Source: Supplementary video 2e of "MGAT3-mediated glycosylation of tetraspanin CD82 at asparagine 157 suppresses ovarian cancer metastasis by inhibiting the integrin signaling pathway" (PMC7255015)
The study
The authors ask whether glycosylation of the membrane protein CD82 matters for adhesion, migration and spread of human ovarian cancer cells. They compare ES2 cells stably carrying an empty vector (MCS), Flag-tagged CD82, or the mutant N157Q, which cannot be glycosylated at asparagine 157.

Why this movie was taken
It is one of six movies (2a-f) from a high-content migration assay of these lines with or without RGD peptides, which carry the fibronectin motif recognised by integrins. The caption does not say which line or treatment is in 2e; from the order it may be CD82 with RGD or N157Q without RGD, but this is unsure. Cells were serum-deprived, seeded in 1% serum on fibronectin-coated wells and monitored for 4 h at 37 °C on an Operetta system, with Harmony analysis. Single panel: cells are grey on black (the contrast method is not stated); coloured lines with arrowheads appear to be software tracks of individual cells. No clock or scale bar; frame interval not given.

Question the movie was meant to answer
How do individual cells in this condition move on fibronectin, and how fast and far?

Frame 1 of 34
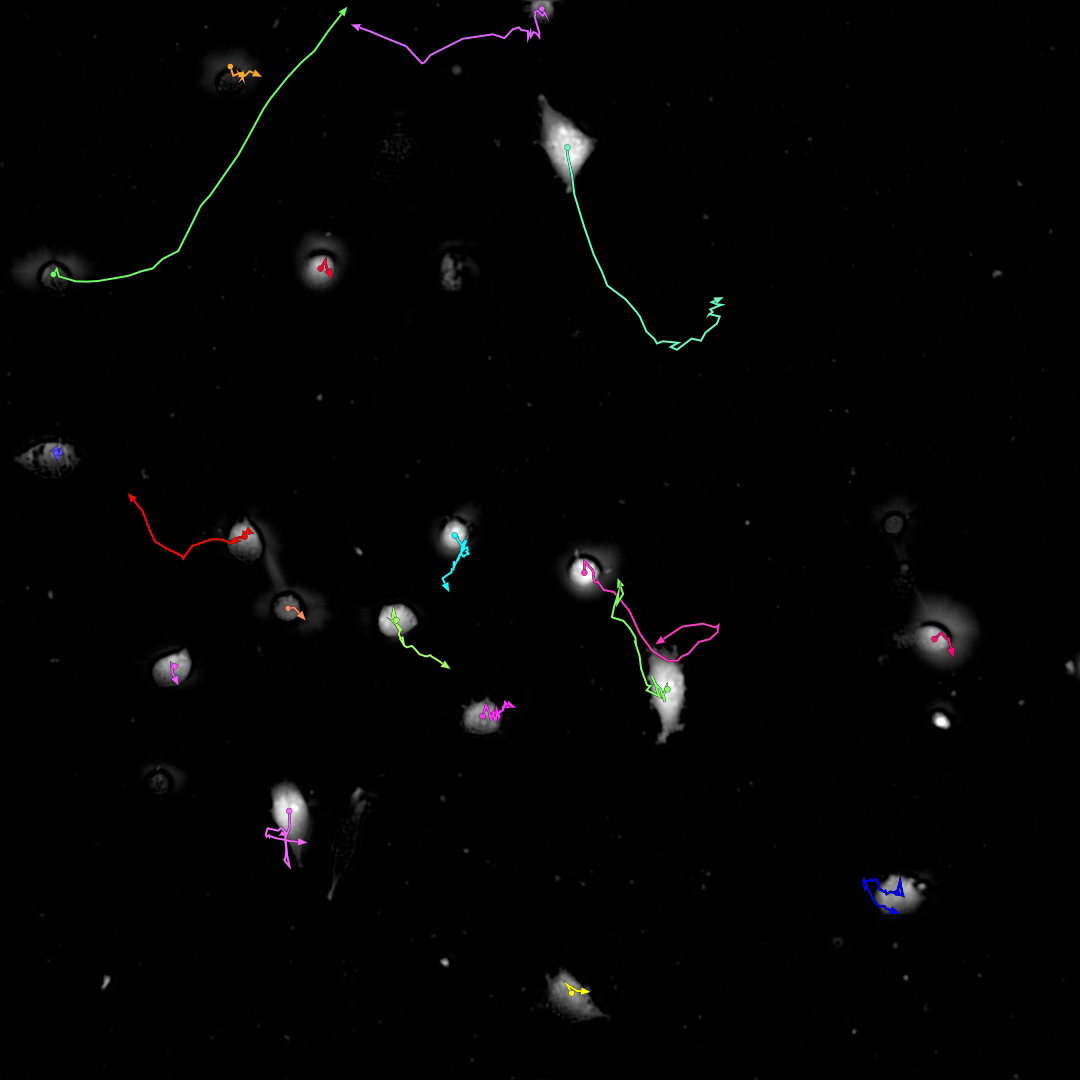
These ES2 ovarian cancer cells sit sparsely on fibronectin, so most can move as individuals with few neighbours to block them. Adhesion to this matrix normally runs through integrins such as α5β1, which grip fibronectin's RGD motif and link it to actin. A cell crawls by forming new adhesions under an actin-driven front while myosin contracts the body and old adhesions release at the rear. In prostate cancer cells on fibronectin, the tetraspanin CD82 interacts with α3β1 and α5β1 and lowers motility (PMC5352085). The assay asks whether its N157 glycan affects this, and soluble RGD, if present here, would compete with fibronectin for the integrins.

The population is already uneven. Several cells are compact and round with halos, probably weakly spread or raised off the substrate, while a few are angular or elongated with tapered ends, suggesting firmer attachment and polarity. Blurred streaks run between two close rounded cells and again between others; they are probably merging halos, not bridges or retraction fibres.

The tracks start on the cells and already extend beyond them, so they probably preview whole paths: a few long and directed, many short and tangled. Initial shape does not simply predict travel, since one long path starts at a faint, rounded cell.

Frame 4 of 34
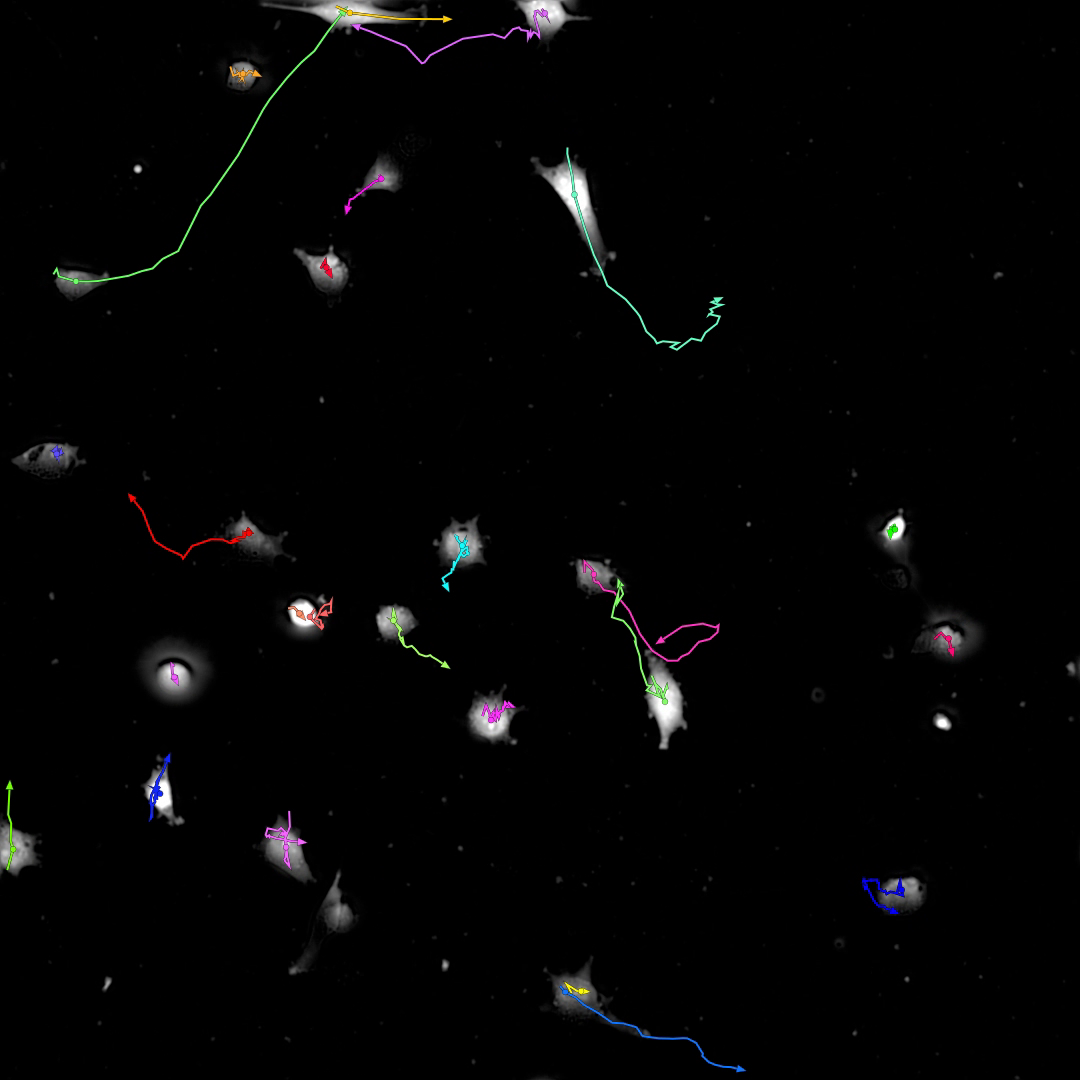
Spreading now dominates over travel. Several cells that began round and haloed have flattened and put out short protrusions, including the central cells; a faint, round lower-left cell became a spindle within one frame. This fits integrins engaging fibronectin while actin pushes the edge outward. Any RGD present has therefore not prevented attachment in these cells. If the movie spans the 4 h, this took roughly 20 min.

Few cells have turned spreading into displacement. The large angular cell near the top has stretched into a long wedge and advanced along its path, its rear still extended, so adhesion release there may lag behind the front. The cell at the start of the longest path has also elongated and begun to move. Others extend spikes in several directions and hardly shift, probably because no single front dominates.

Spreading is not universal: one left-hand cell has rounded up, through either loosened adhesion or mitotic entry. The streak between two rounded cells went as soon as one of them spread, as a halo would. Position markers sliding along fixed lines support the tracks being full-path previews.

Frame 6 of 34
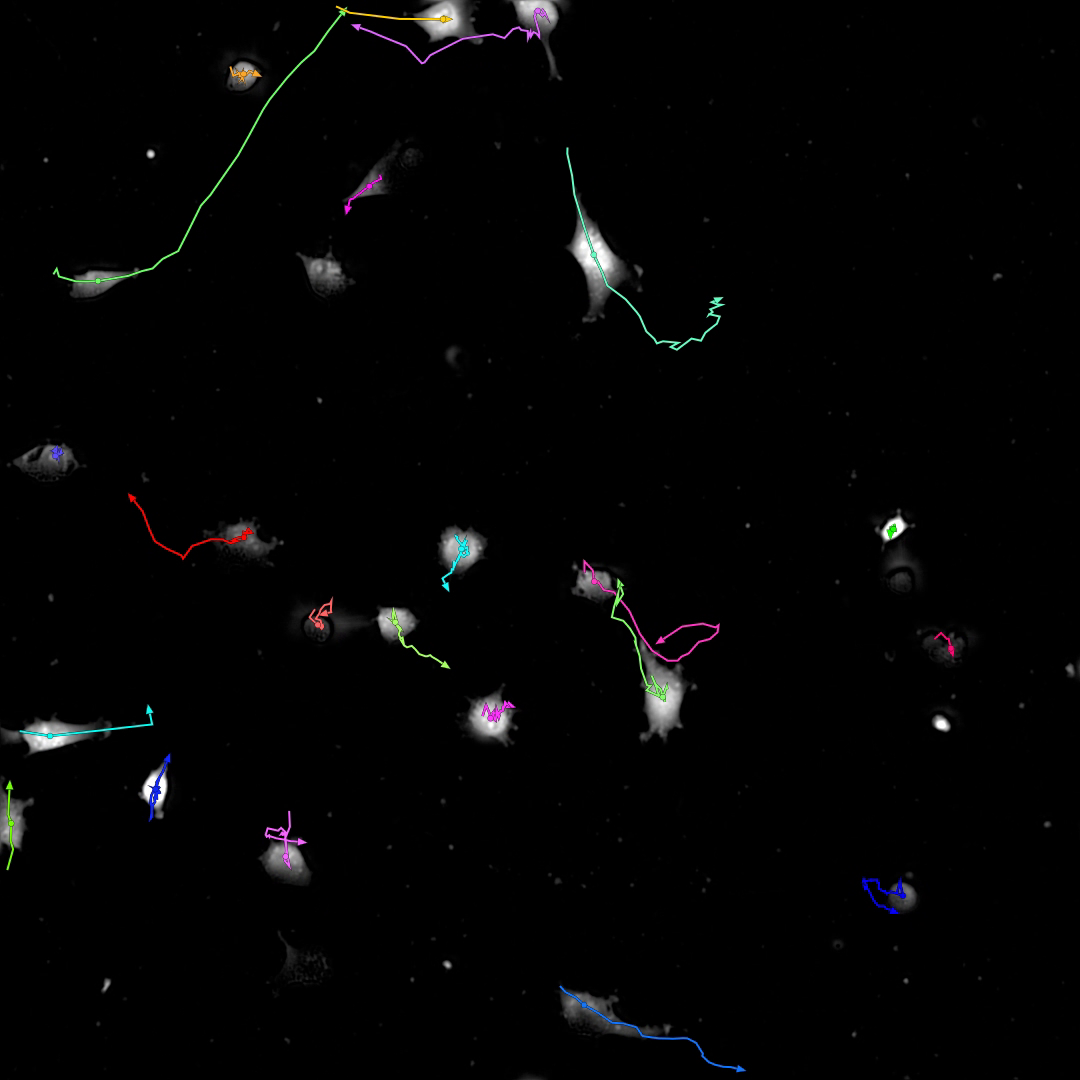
Some cells now complete the crawling cycle, coupling rear release to frontal advance. The large wedge cell pulls in its trailing end, pushes out a broader front and shifts its body by roughly a cell width, so the rear lag I noted earlier was brief. The stretched cell at the top edge shortens into a compact body near the leading end of its path, as expected if myosin contraction broke its rear adhesions. Another elongated cell crawls in from the left behind a forked front. The central spiky cells still flatten or retract spikes almost in place.

Weak adhesion is also sorting the population. The haloed left-hand sphere that rounded up earlier disappears abruptly, leaving no daughter pair. This favours detachment over mitosis. RGD competition could contribute if present, but so could poor attachment. A second bright, rounded cell nearby only dims: it stays where it was as a faint ringed body, still tracked, so loss of brightness alone does not mean loss of the cell.

One flattened upper cell loses its track while still visible, so short tracks need not mean immobile cells.

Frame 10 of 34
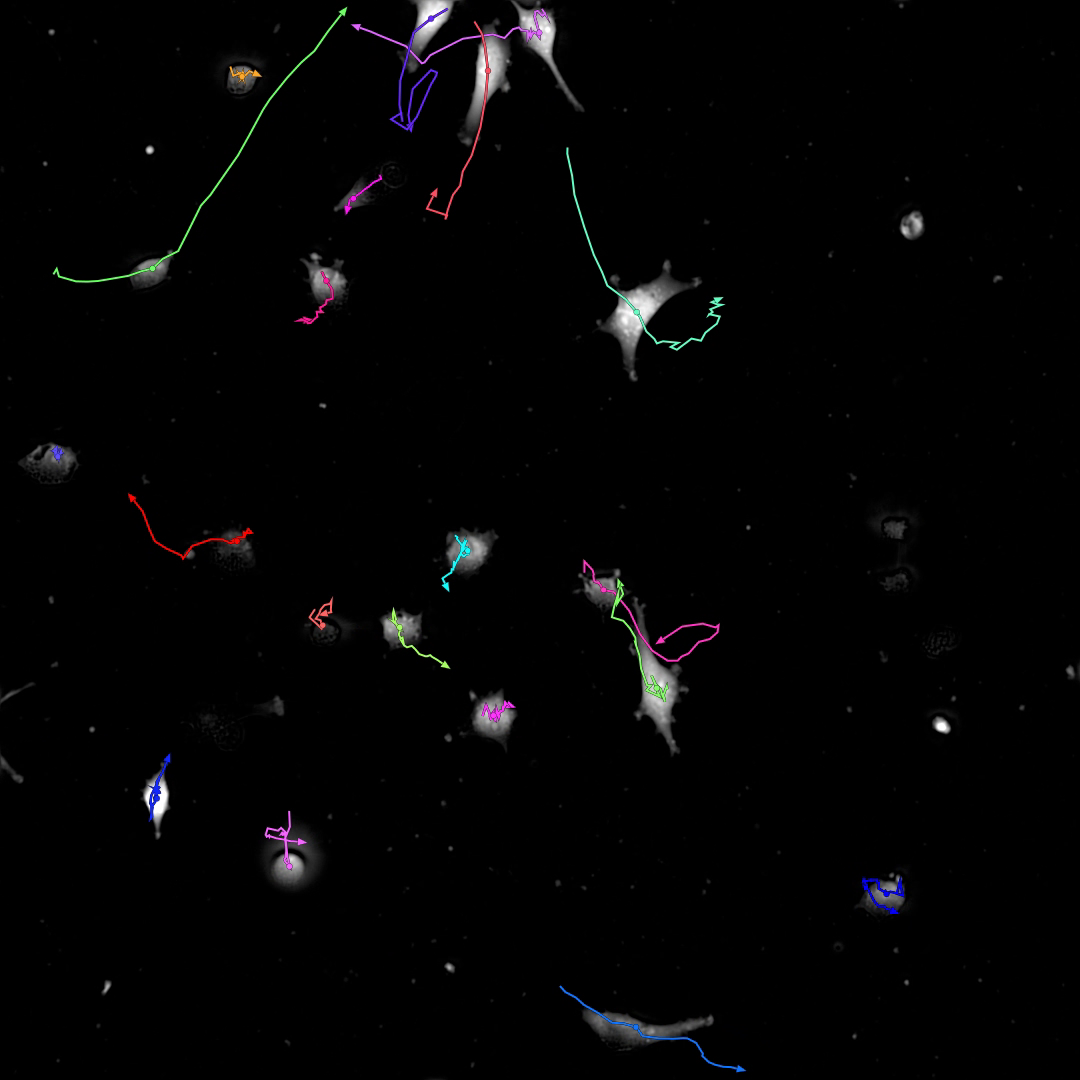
A single persistent front makes the fastest traveller so far. The elongated cell from the left advances about five rounded-cell diameters in four frames behind a forked leading edge. Midway its body turns from bright to a faint granular shadow and its track ends, yet the bright tip and the body keep moving: brightness is a poor guide to adhesion here, and the software misses this cell.

Steering limits others. The large cell below the top edge has pulled in its rear but splits its front into two, then three or four arms, turning as it advances another cell width; the arms probably compete for actin and adhesions. The cell on the longest path moves more simply, shortening as its body comes forward. A large cell in a neighbouring pair stretches at both ends yet barely shifts, and the central spiky cells still stall, so protrusion alone does not yield migration.

Adhesion stays dynamic: one lower-left cell draws in its edges and becomes a haloed sphere, either loosening or entering mitosis.

On the right, a bright compact cell gives way to a faint granular body in place. It may have spread, but contrast loss like the crawler's could look the same.

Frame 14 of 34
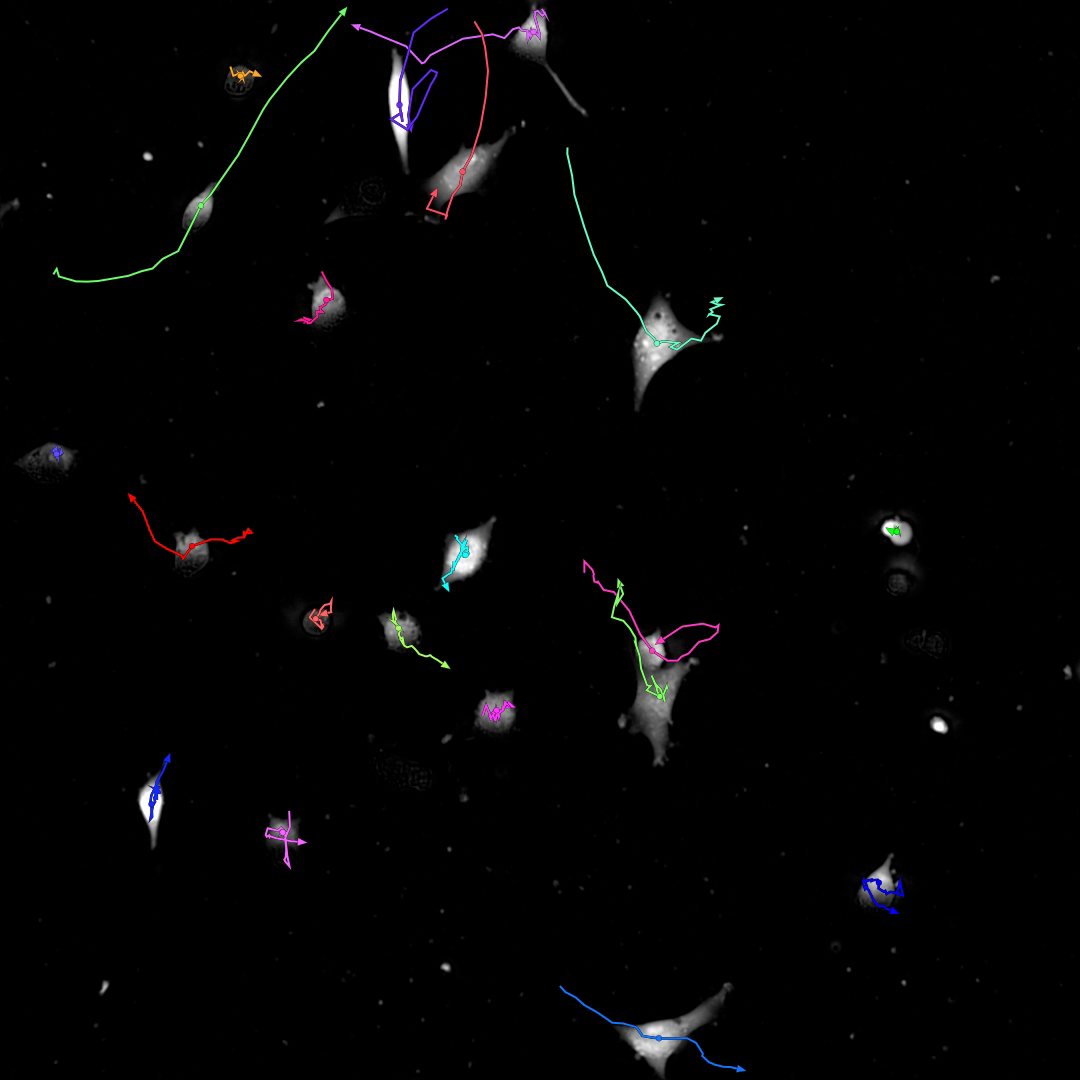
Polarity now separates travellers from cells that stall. The faint crawler from the left goes furthest, about six rounded-cell diameters, its granular body following a small bright tip although nothing tracks it. The cell on the longest tracked path turns but stays a compact spindle, advancing more than its own length. Near the top, another crawler pushes a broad front ahead of a tapering tail, probably with contraction concentrated at the rear. The large multi-armed cell resorbs arms into a simpler three-cornered form but moves only modestly, as if competing fronts were still resolving. A central spiky cell becomes a spindle almost in place, so polarity alone is not enough; its ends may still be anchored.

The smaller cell of the neighbouring pair crawls along the larger cell's extended arm until they touch, possibly using it as a guide.

The lower-left sphere flattens within two frames as a single cell, favouring temporary loss of spreading over mitosis. On the right, faint bodies become bright and round, one only briefly, further showing that fading need not mean detachment, although focus may contribute.

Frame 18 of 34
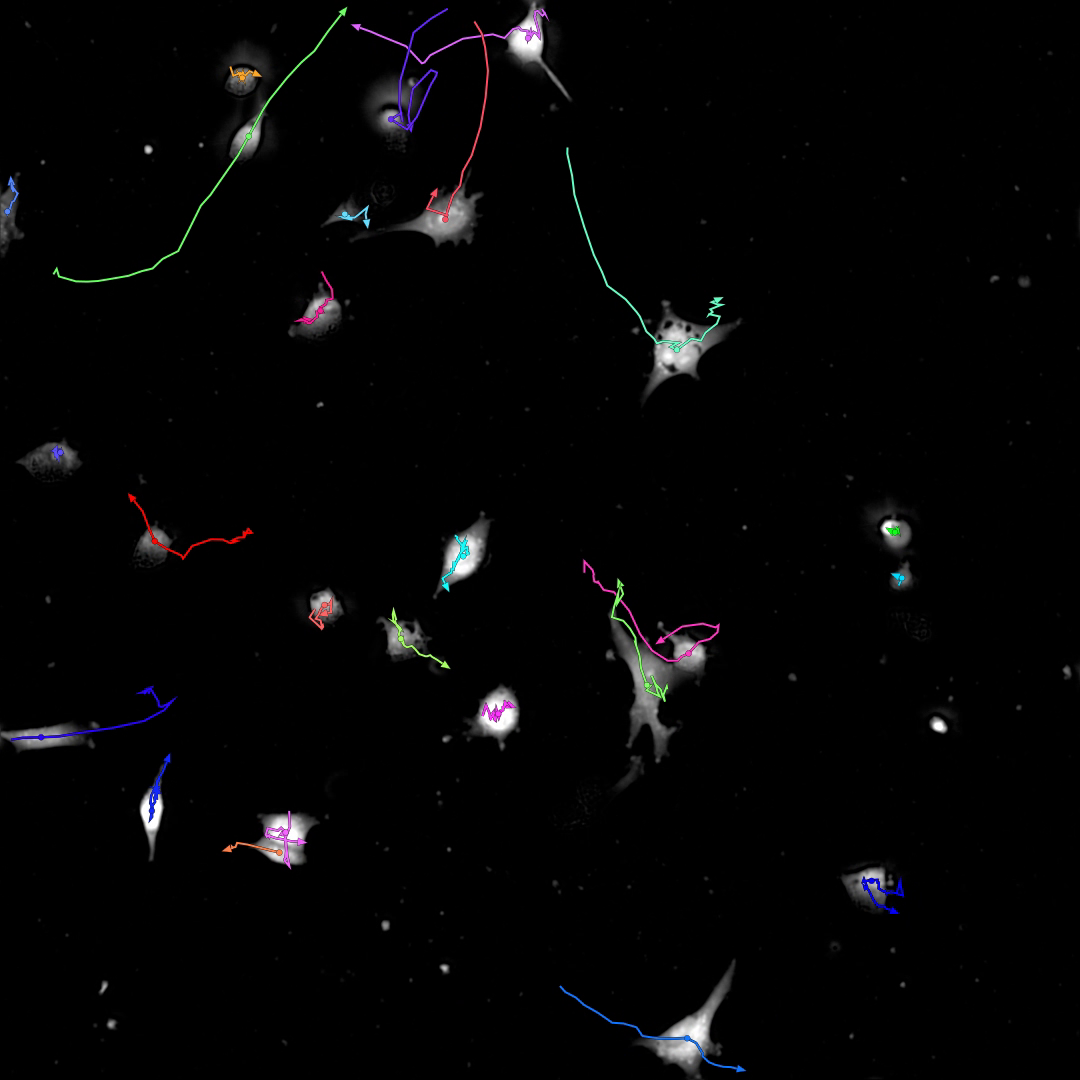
Front-rear polarity proves reversible. The crawler near the top moves forward, but its leading end then narrows into a long, tail-like process while its former rear broadens into a spiky edge. Rac-driven protrusion and Rho-driven contraction may have exchanged ends, a guess that fits the hook ahead in its track.

The cell on the longest tracked path keeps one axis and again advances about its own length. The faint, untracked crawler travels about five rounded-cell diameters and brings its bright tip up to the larger cell of the neighbouring pair. Stable polarity, more than protrusion alone, marks the far travellers. The multi-armed cell grows a new arm but barely shifts; dark, round, vacuole-like spaces multiply inside it, and a small central cell shows some too.

The bright spindle near the top collapses into a haloed sphere within one frame, suggesting sudden adhesion loss, though mitotic rounding remains possible. The smaller cell of the pair moves sideways along its neighbour, weakening the idea that the arm guided it. A new elongated cell enters from the left.

At lower left, a small, faint cell becomes a broad, bright body carrying two tracks: division, overlapping cells or split segmentation.

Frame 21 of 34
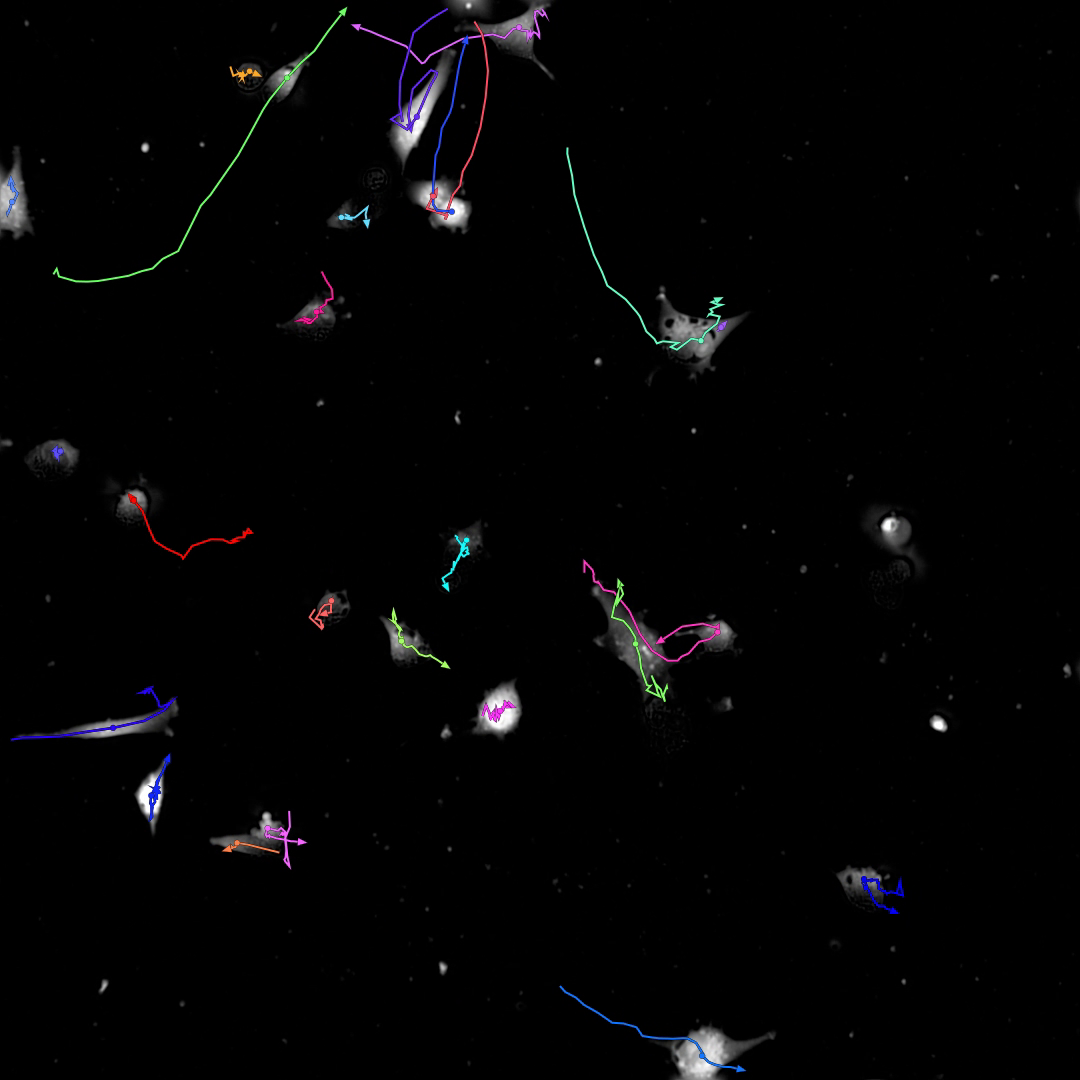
The crawler near the top gives way to two cells whose origin is unclear. It first pulls in its long process, then within one frame two touching, haloed round bodies stand in its place; these brighten and begin spreading as a second track starts. Paired re-spreading looks like division, but the cell was still well spread one frame earlier, at most about 7.5 min if the movie spans 4 h. Mitosis takes about 30 min in A549 and an hour in HeLa cells (PMC3180452), so a cell that rounded up beside a newly settled one is at least as likely. A second faint disc lay beside the nearby sphere shortly before.

Rounding means something else nearby: the sphere that collapsed from a spindle re-spreads as one elongated cell, favouring temporary adhesion loss over mitosis.

Elsewhere, rear release sets progress. The larger cell of the neighbouring pair retracts its lower arms and shifts toward its opposite end as the faint crawler passes its lower end, while its smaller neighbour crawls away. The cell entering from the left advances but stretches greatly, its rear probably still anchored. At lower left, the two-track body resolves into an elongated cell moving away from a small granular one, so split segmentation now looks less likely.

